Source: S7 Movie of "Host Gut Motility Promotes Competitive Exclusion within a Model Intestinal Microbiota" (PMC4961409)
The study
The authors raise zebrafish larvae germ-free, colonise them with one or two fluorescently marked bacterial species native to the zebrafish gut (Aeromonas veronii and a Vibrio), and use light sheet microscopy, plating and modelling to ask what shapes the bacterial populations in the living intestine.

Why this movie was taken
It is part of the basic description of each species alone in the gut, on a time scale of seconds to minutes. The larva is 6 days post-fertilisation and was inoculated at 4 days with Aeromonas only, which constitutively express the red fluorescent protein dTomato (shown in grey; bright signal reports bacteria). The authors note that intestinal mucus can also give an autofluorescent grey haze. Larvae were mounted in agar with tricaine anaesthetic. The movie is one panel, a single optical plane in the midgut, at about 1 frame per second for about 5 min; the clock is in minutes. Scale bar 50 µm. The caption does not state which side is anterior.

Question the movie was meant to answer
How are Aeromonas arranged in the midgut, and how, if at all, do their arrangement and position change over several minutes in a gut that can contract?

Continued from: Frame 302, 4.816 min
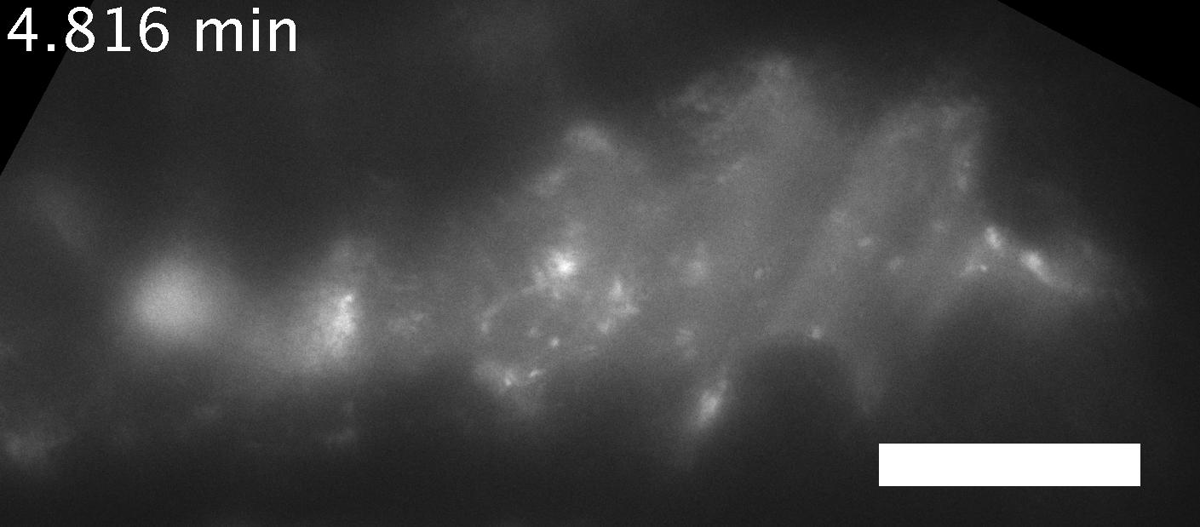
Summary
The midgut wall squeezes this stretch of lumen about every 12 s, roughly two dozen times in 4.8 min, and *Aeromonas* respond according to where they sit. The rhythm holds while its strength waxes and wanes: strong squeezes cluster near 1.4–2.0 and 3.4–4.0 min, weaker ones near 2.2–3.2 min and after 4.2 min. In strong squeezes the far end narrows first and the narrow segment a few seconds later, so the contraction probably travels.

Dense, cohesive masses, perhaps bound by mucus, ride this motion. One is swept about 55 µm into the wider lumen within 3 s at the start and falls back at each squeeze until about 1.5 min. Others enter from the far end before squeezes. From 1.6 min strong squeezes flatten and clear the masses from the plane; they reappear briefly at 1.76, 1.97, 3.50 and 3.75 min. In weak phases, lumps and glow gather at the entrance (3.25 and 4.82 min).

Groups in folds ride up and down with the wall, and the far lining group is pressed and loosened, yet both persist. These changes are too fast for growth, so they reflect transport, deformation and exchange with unseen depths.

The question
Most visible *Aeromonas* are grouped: two or more dense luminal masses, smaller clusters in folds and along the lining, and fewer separate rods. Over minutes, luminal masses shift back and forth by tens of micrometres and enter and leave the plane, while fold and lining groups stay in place and move with the wall. The movie answers clearly that arrangement is clustered and position dynamic, in step with a rhythmic wall movement. Contraction is the likely cause, but muscle was not imaged. Swimming is not needed to explain the motion: in another fish of this study filmed at about 33 frames per second, *Aeromonas*, labelled non-motile by the authors, held their pattern over fractions of a second in which swimming *Vibrio* did not. One plane in one fish cannot show net transport, expulsion, whether lumps were pieces or one mass, or whether a few rods swim. Haze prevents counting cells.

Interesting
1. Fold bacteria may form a reservoir that outlasts displacement of the luminal masses. Persistence of signal is well supported; identity of the cells and any reseeding are guesses. In other work, *E. coli* spread is suppressed in larval zebrafish gut folds, where cells accumulate (PMC10998401), and non-motile *Vibrio* regrow from residual small aggregates and a few planktonic cells after contraction-packed masses are expelled (PMC7112236). Photoconverting fold bacteria and following them in 3D for hours would test this.

2. The gut may combine a steady rhythm with slow changes in strength, rocking contents while limiting net transport. The period is well supported, about 12 s here and about 12–13 s in a second fish of this study carrying *Vibrio*; the strong bouts number only two, too few to call periodic. About five per minute exceeds the roughly two per minute reported for 6 dpf larvae, also under tricaine but in the posterior intestine (PMC11708011), so gut region may matter. Longer volumetric imaging of muscle calcium alongside bacteria, with varied anaesthetic and known anterior, would test this.

3. Mucus may hold *Aeromonas* together and in place: rods appeared in a row near 1.7 min, two bodies held position for about 6 s near 2.5 min, and a loose ring formed at 4.82 min. Confidence is low to moderate, because adhesion between cells or chance sectioning could look similar. Mucus labelling, faster 3D imaging and adhesion mutants would separate these.

